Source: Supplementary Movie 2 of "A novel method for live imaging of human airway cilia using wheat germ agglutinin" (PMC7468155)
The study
The authors stain the inner surface of freshly obtained, unfixed mouse and human tracheae with a fluorescent lectin and film the cilia in place with a high-speed camera, without detaching cells from the tissue. Human tracheae came from patients undergoing laryngectomy.

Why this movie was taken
It is the example of undamaged human tracheal epithelium, for comparison with samples from patients with earlier radiation therapy or tracheotomy. The strip of trachea lies luminal side up and is viewed from above through a 60x water-immersion objective. FITC-labelled wheat germ agglutinin (FITC-WGA) binds sugar chains on the surface of cilia; brighter grey means more label. There is one greyscale panel. The legend mentions transmitted and epi-fluorescent light, but the single panel appears to be the fluorescence view. Human samples were recorded at 125 frames per second (8 ms per frame) for beat-frequency analysis; the legend gives playback at 0.24x real speed. No clock is printed. Scale bar 20 µm.

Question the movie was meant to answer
Can ciliary movement be followed in intact human trachea with this label, and what are its speed and direction across the field?

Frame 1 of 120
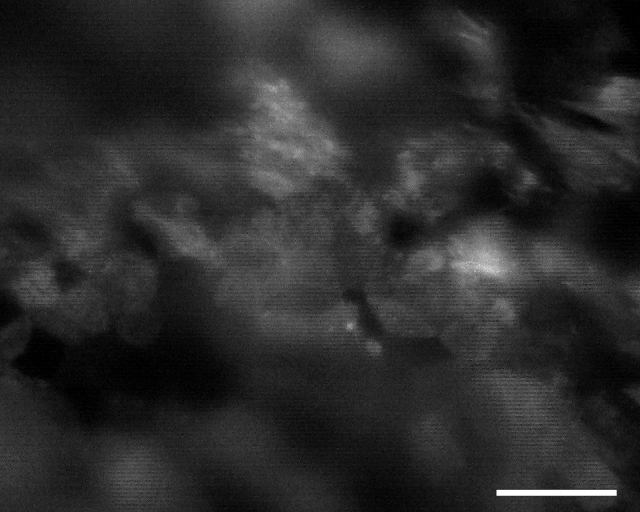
The inner face of this human trachea is a pseudostratified epithelium in which multiciliated cells sit among mucus-secreting and basal cells. In airways generally, each multiciliated cell carries some 200 or more motile cilia, about 6–7 µm long. Axonemal dynein slides their microtubule doublets to bend them, with a fast, extended effective stroke and a slower, curled recovery stroke through the thin periciliary fluid. Neighbouring cilia beat slightly out of phase, as metachronal waves that carry mucus toward the larynx. FITC-WGA binds sialic acid and N-acetylglucosamine on the glycoproteins coating the cilia, so the experiment asks whether beating can be followed in intact tissue, and how fast and in which direction it runs.

Here the ciliary coat is labelled patchily. The clearest tuft is roughly 17 µm across and 20 µm long and finely streaked, as expected of bundled cilia, and at that size it probably belongs to more than one cell. The brightest tuft lies to its lower right, beyond a small dark gap. Dimmer rounded patches of cell size are probably other ciliated apices. The dark gaps could be non-ciliated cells, poorly labelled areas or folds, since the uneven surface leaves much of the tissue out of focus. WGA also binds mucus, so some bright material may not be cilia. One frame captures a single instant of posture, so beating and direction remain untested.

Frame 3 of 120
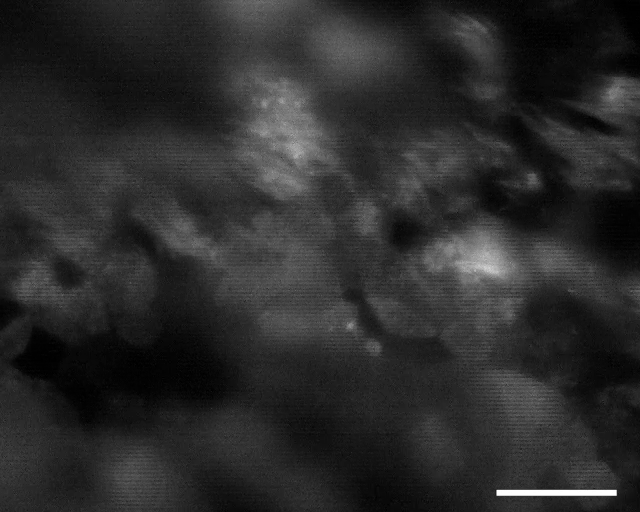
The cilia are moving under their own power while the epithelium beneath them stays still. Over two frames, about 16 ms at the stated rate, the right flank of the clearest tuft draws in by roughly 2–3 µm. Its streaks rearrange, and small bright dots, probably tips or bends seen nearly end-on, appear at its far end. In the neighbouring tuft to its right, a compact bright bundle spreads into fainter oblique streaks. The dark slit and bright speck nearby hold their places, so tissue drift cannot explain these changes.

Dynein-driven bending is the likely cause. Human airway cilia typically beat at several to about 15 Hz, so this interval is only a fraction of one beat. It cannot yet separate effective from recovery stroke, or show a wave's direction, and cilia tilting through the focal plane also change brightness. The brightest tuft reshapes mainly along its left side.

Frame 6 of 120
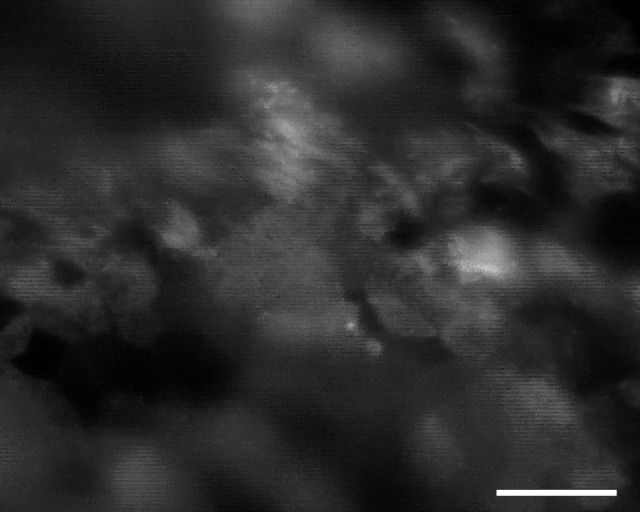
Different patches of this epithelium are now caught at different stages of the beat, and one has begun to reverse. In the clearest tuft, the right flank that drew in earlier sends faint oblique streaks outward again by a few micrometres, while the dots at its far end blur. This is what cilia swinging back, or tilting out of focus, would give. Its right-hand neighbour gathers diffuse label into a slender oblique band, mostly within the first 16 ms. At roughly 10 µm, the band is longer than one cilium, so it is probably an overlapping bundle.

The brightest tuft meanwhile loses its left lobe and ends more compact, and a tuft to the left of the clearest one shortens from streaks into a rounded bundle. The slit and specks stay fixed, so the motion remains ciliary.

Such staggered postures fit metachronal coordination, but also neighbours beating at different rates or orientations. At about 10 Hz, 24 ms is only a quarter-cycle, so frequency and wave direction stay open.

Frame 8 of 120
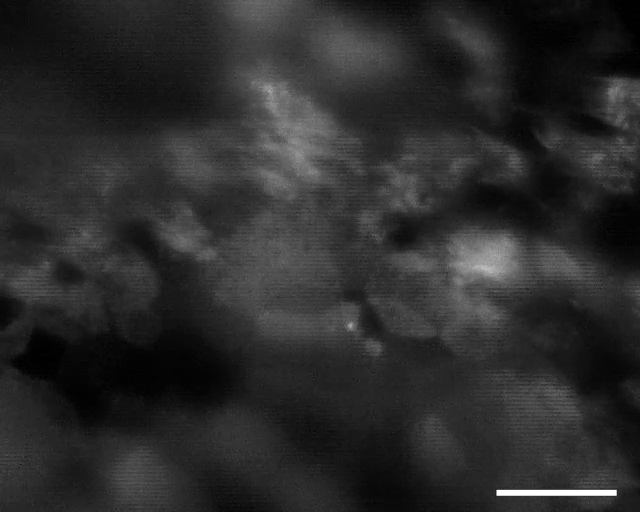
Several ciliary bundles now shift toward the same side, the first hint that neighbouring cells share a beat axis. In the clearest tuft, the return that began as faint streaks along the upper flank passes to its lower part. The flank there advances only about 1 µm toward its right-hand neighbour in about 16 ms, and the lower end separates into coarse, parallel oblique strands. The tuft on its other side reaches its shortest, most rounded posture and then begins to re-extend, shifting the same way, and the brightest tuft widens along its upper right face.

The right-hand neighbour is out of step. Its slender band kinks within 8 ms, then breaks into a ragged patch, so the bundled cilia have probably splayed or curled apart. The speck remains fixed.

In airways generally, planar polarity aligns basal bodies and so stroke direction across cells. The shared shift fits that, but whether it is an effective or recovery stroke is unclear, as one pass cannot show which direction is faster, and tilting through focus could mimic part of it.

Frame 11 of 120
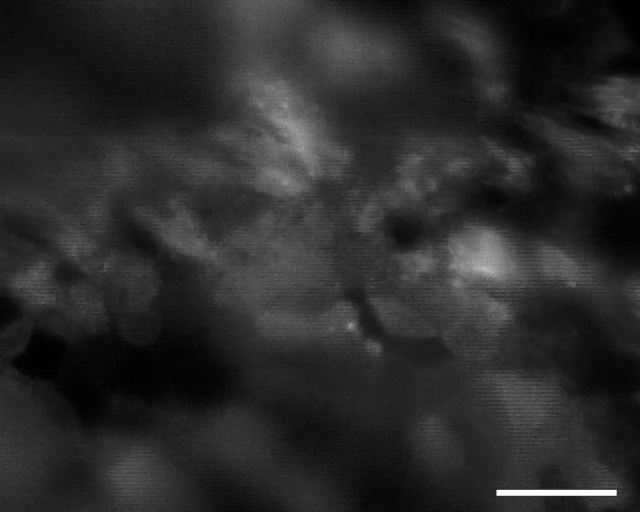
The shared beat axis is becoming clearer, and the first ciliary group completes a beat. The tuft to the left of the clearest one stretches from a compact bundle back into an oblique band, and by about 72 ms from the start it closely resembles its opening posture. One beat in nine frames would be roughly 13–14 Hz, though a single cycle timed in 8 ms steps is a coarse measure.

The clearest tuft pushes its lower flank out further, while its upper part draws in by about 2 µm. Separate strands merge into a steep, bright ridge, so the cilia may be gathering near the turn of their stroke, or tilting through focus. Its upper and lower parts moving oppositely suggests that different cells or beat phases lie within the one tuft. Cilia at the far right of the field change from a ragged patch into nearly parallel streaks on a similar slant. This alignment across separate cells supports planar polarity, but gives an axis, not a direction.

The brightest tuft had been swelling along its upper right face, and that face collapses almost entirely within the last 8 ms. Fragments of the splayed neighbour settle into short, smoother bundles around the dark gap. With the bright speck still fixed, these are ciliary movements.

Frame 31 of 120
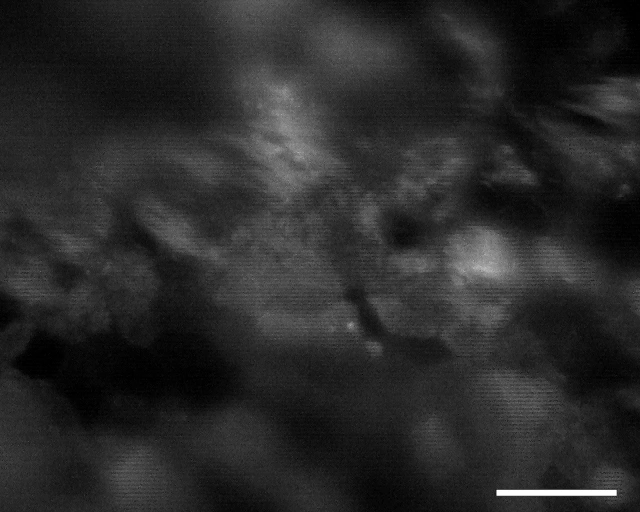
The cilia are beating rhythmically, and full cycles can now be followed. The brightest tuft sends out a left lobe, which joins a fainter neighbouring patch, then loses it. The left tuft shortens into a bright bundle at about the time that lobe grows, then re-extends into its oblique band. Both repeat after about nine to ten frames, or 72–80 ms, giving roughly 12–14 Hz, with an uncertainty of a frame or so per cycle. Rates near this are usual for human airway cilia; control bronchial cultures average about 11 Hz (PMC8469815).

The upper right face of the brightest tuft keeps a slower rhythm. It swells over some 50 ms and then collapses between the last two frames, about 160 ms after its previous collapse, or roughly 6 Hz. This single bright tuft therefore probably holds more than one cell, or its upper cilia reach focus only on some strokes.

The speck stays put, so the sheet is anchored while its cilia move. The left tuft and the lobe reshape over similar times here, which does not show that one wave links them. Effective and recovery strokes cannot yet be told apart, so transport direction remains open.

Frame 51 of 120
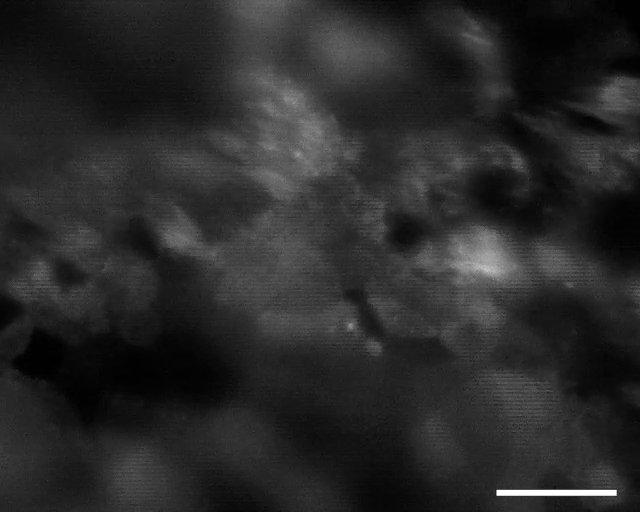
The epithelium is still beating steadily about two beats later, but its ciliary groups do not all keep the same time. The left tuft is rounded roughly every 8–9 frames, about 14 Hz. The lobe of the brightest tuft returns only after about 12 frames, near 10–11 Hz, and that tuft's upper right face again swells and collapses about 160 ms after its last collapse, near 6 Hz.

In the latest cycle, a small patch beside the brightest tuft closes in, the two join as a broad lobe within about 16 ms, and the lobe is gone some 24 ms later. The clearest tuft draws its flank in mid-cycle, then swings out by 2–3 µm as that lobe forms, while its right-hand neighbour arches over the dark gap and breaks up again.

The upper face swells over several frames and collapses within one or two. This uneven timing could reflect slow and fast phases of the dynein-driven stroke, but cilia leaving the focal plane would also look abrupt. Unequal rates fit cells that each set their own beat; a single locked wave would need one shared rate. The speck stays put, so the tissue beneath remains stable.

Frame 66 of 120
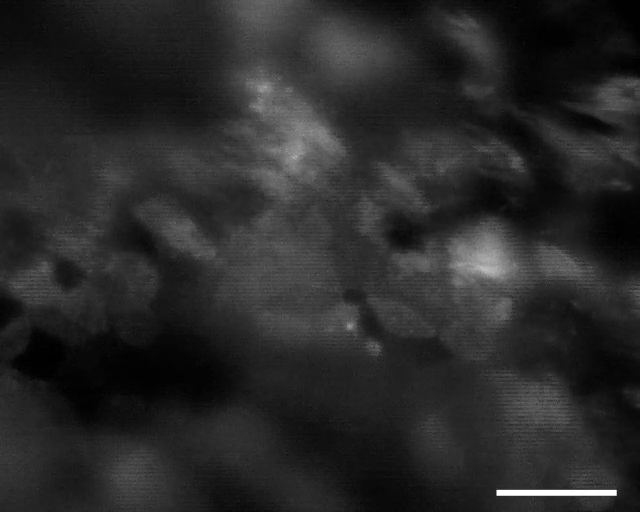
The epithelium keeps its beat, and its ciliary groups look nearly synchronous here, probably by coincidence of different rates. Ten frames before the current one, most tufts held similar postures: elongated left tuft, the brightest tuft without its lobe, and a slender oblique band beside the dark gap. The clearest tuft, though, was narrow then and is swung out now, so it did not share that repeat.

Within this beat, the clearest tuft has drawn in its right flank and holds it there while the brightest tuft extends its left lobe, the left tuft shortens and the slender band frays. The clearest tuft then swings out by roughly 2–3 µm within about 24–40 ms as the lobe disappears, the left tuft elongates and the band re-forms. The outward swing comes about 16–24 ms after the lobe's peak, whereas one beat earlier the two coincided, and successive outward swings are about 13 frames apart, near 9–10 Hz. The lobe takes 11–12 frames and the left tuft about nine.

Cilia on separate cells thus swing along a similar axis, as planar polarity would probably produce, but at their own rates, so the small delays seen here cannot be taken as a wave passing between them. Focal tilt leaves stroke identity and transport direction unsettled. The fixed speck shows that the tissue itself stays stable.

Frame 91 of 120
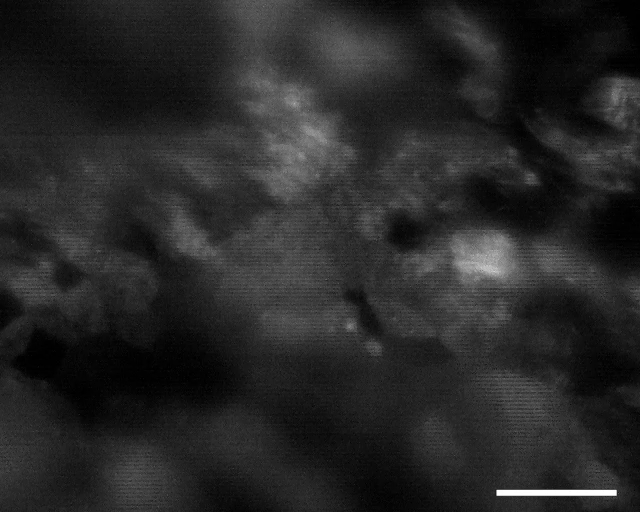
The epithelium keeps beating, and its ciliary groups are clearly not locked together. Since the last note, the left tuft has rounded about every nine frames, near 13–14 Hz, while the clearest tuft has swung out only about every 13 frames, near 9 Hz. In the latest beat, the left tuft elongates and the band beside the dark gap gathers while the clearest tuft is still drawn in, and its outward swing follows roughly 16–32 ms later. With unequal rates such delays must change from beat to beat, so they are not a fixed lag between coupled cells. The band beside the gap is also more ragged, splitting into thin strands.

The lobe of the brightest tuft keeps a third rhythm. It has not yet rebuilt 72 ms after its last peak, and its earlier repeats took 11–12 frames, about 10–11 Hz. The clearest tuft draws in within about 16 ms, rests, then swings out over 24–32 ms, so outward motion is not the faster one here, and stroke identity and transport direction stay unresolved.

The slit itself narrows and reopens at about 13 Hz, more strongly than early in the movie, so cilia probably border it; the fixed speck is the better evidence that the tissue is stable.

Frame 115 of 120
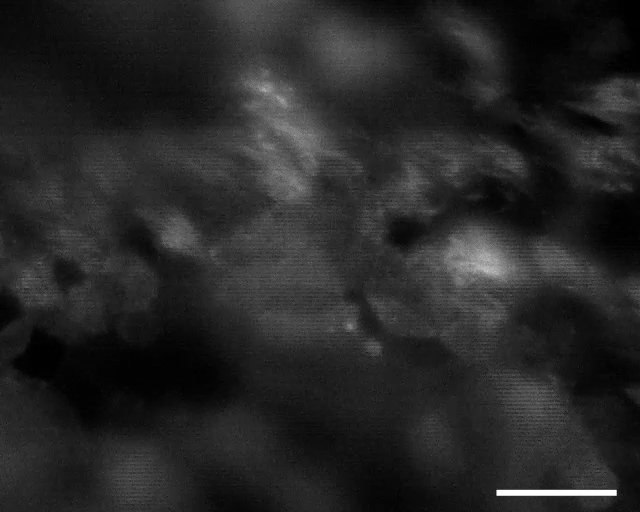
The epithelium still beats vigorously, and its ciliary groups shift in timing because they run at different rates. In the latest cycle, the clearest tuft starts broad with its right flank out while the left tuft is short. The flank then draws in over about 32–48 ms as the left tuft lengthens. Nine frames later the left tuft is short again, in almost the same posture, yet the clearest tuft is now narrow, sending only faint streaks outward.

The same left-tuft posture thus coincides with opposite postures of the clearest tuft. The left tuft repeats every nine frames or so, about 13–14 Hz, while the clearest tuft's flank takes about 12–13, near 9–10 Hz. That is close to three beats against two, so a single phase-locked wave cannot link them. In zebrafish, patches with their own beat rate correspond to individual multiciliated cells (PMC9940908); the same probably holds here.

The upper face of the brightest tuft has swelled and collapsed once more, about 160 ms after the collapse at the start of this interval. The fixed speck again shows stable tissue. FITC-WGA reveals rhythmic beating along a similar axis in several cells, but the effective stroke and transport direction remain unresolved.

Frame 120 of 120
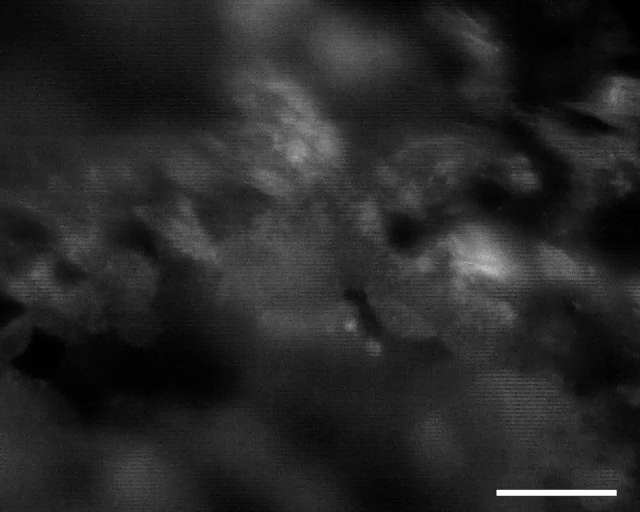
The clearest tuft completes its next outward swing, on its own schedule rather than the left tuft's. The left tuft first lengthens from a short bundle into an oblique band, mostly within 16 ms. The right flank of the clearest tuft then advances about 2–4 µm over some 24–32 ms. It was last fully out about 110 ms ago, so this beat runs near 9 Hz, in line with its earlier ones, while the left tuft has needed only about 72 ms per beat.

The left tuft therefore leads here because its faster rhythm has brought it to that point; one beat ago the same tuft was shortest when the clearest tuft was out. This sequence is not evidence for a wave passing from one to the other.

Cilia above the dark gap disperse into a fine arch as a small bundle gathers beside it, and the brightest tuft stays compact along its upper face, as it does for most of its slow cycle. The fixed speck confirms ciliary motion over stable tissue; transport direction remains unresolved.

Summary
Multiciliated cells of this human trachea beat steadily for about 0.95 s (120 frames at 8 ms), with no general slowing. Axonemal dynein bends the cilia, and FITC-WGA on their surface coat shows bundles swinging, fraying and regrouping over a sheet that does not drift. The clearest tuft's right flank repeatedly draws in and swings out by about 2–4 µm.

The epithelium is a mosaic of patches, each with its own beat rate, mostly between about 7 and 14.5 Hz. The tuft to the left of the clearest one beats at about 13.5 Hz and the cilia beside the dark gap at about 13 Hz. The brightest tuft's left lobe and the cilia below that tuft beat at about 11 Hz, and its upper right face surges at about 6 Hz, six times in the movie. The clearest tuft is itself mixed: its top runs near 12.5 Hz, its middle and right flank near 9 Hz and its lower end near 14.5 Hz. The left tuft therefore does not lead the clearest tuft by a fixed delay; it gains about four beats on that tuft's right flank over the movie.

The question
The movie answers this partly. Ciliary movement can clearly be followed in intact human trachea: tufts change posture between frames 1 and 8, and keep repeating it to frame 120, while the speck beside the slit stays within about 0.1 µm. Beat rate is measurable patch by patch, assuming 125 frames per second. Motion in most groups is weakly biased along a similar axis, running from the left tuft toward the brightest tuft. Within each of the patches examined, the label pattern also travels with a component toward the brightest-tuft side, at roughly 120–500 µm/s. That is a direction for the visible pattern, not for mucus. It could be a metachronal wave inside one patch or the swing that stays longest in focus, and no carried particle is seen, so the effective stroke, transport direction and transport speed are not resolved.

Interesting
First, neighbouring patches about the size of one or two cells keep unequal rates, and even one tuft contains three. In zebrafish, such patches match individual multiciliated cells (PMC9940908), so each cell probably sets its own rate and fluid coupling between cells is too weak here to lock them. I am confident of the different rates, but not of the cell borders. Single-cell membrane labelling with frequency maps at several focal planes would test this.

Second, the brightest tuft's upper face surges over several frames but collapses within one or two (8–16 ms), at about half the rate of nearby cilia. This could mark a fast stroke in a slow cell, or cilia leaving focus abruptly on some beats. The asymmetry is clear, its meaning uncertain. Faster imaging in side view, with tracer beads, would test it.

Third, the WGA-positive speck beside the slit is never cleared despite nearby beating. It could be anchored mucus, or the surface of a non-ciliated cell. I am sure it stays, but only guessing what it is. Gentle washing, followed by staining for MUC5AC, MUC5B and a ciliary marker, would help identify it.

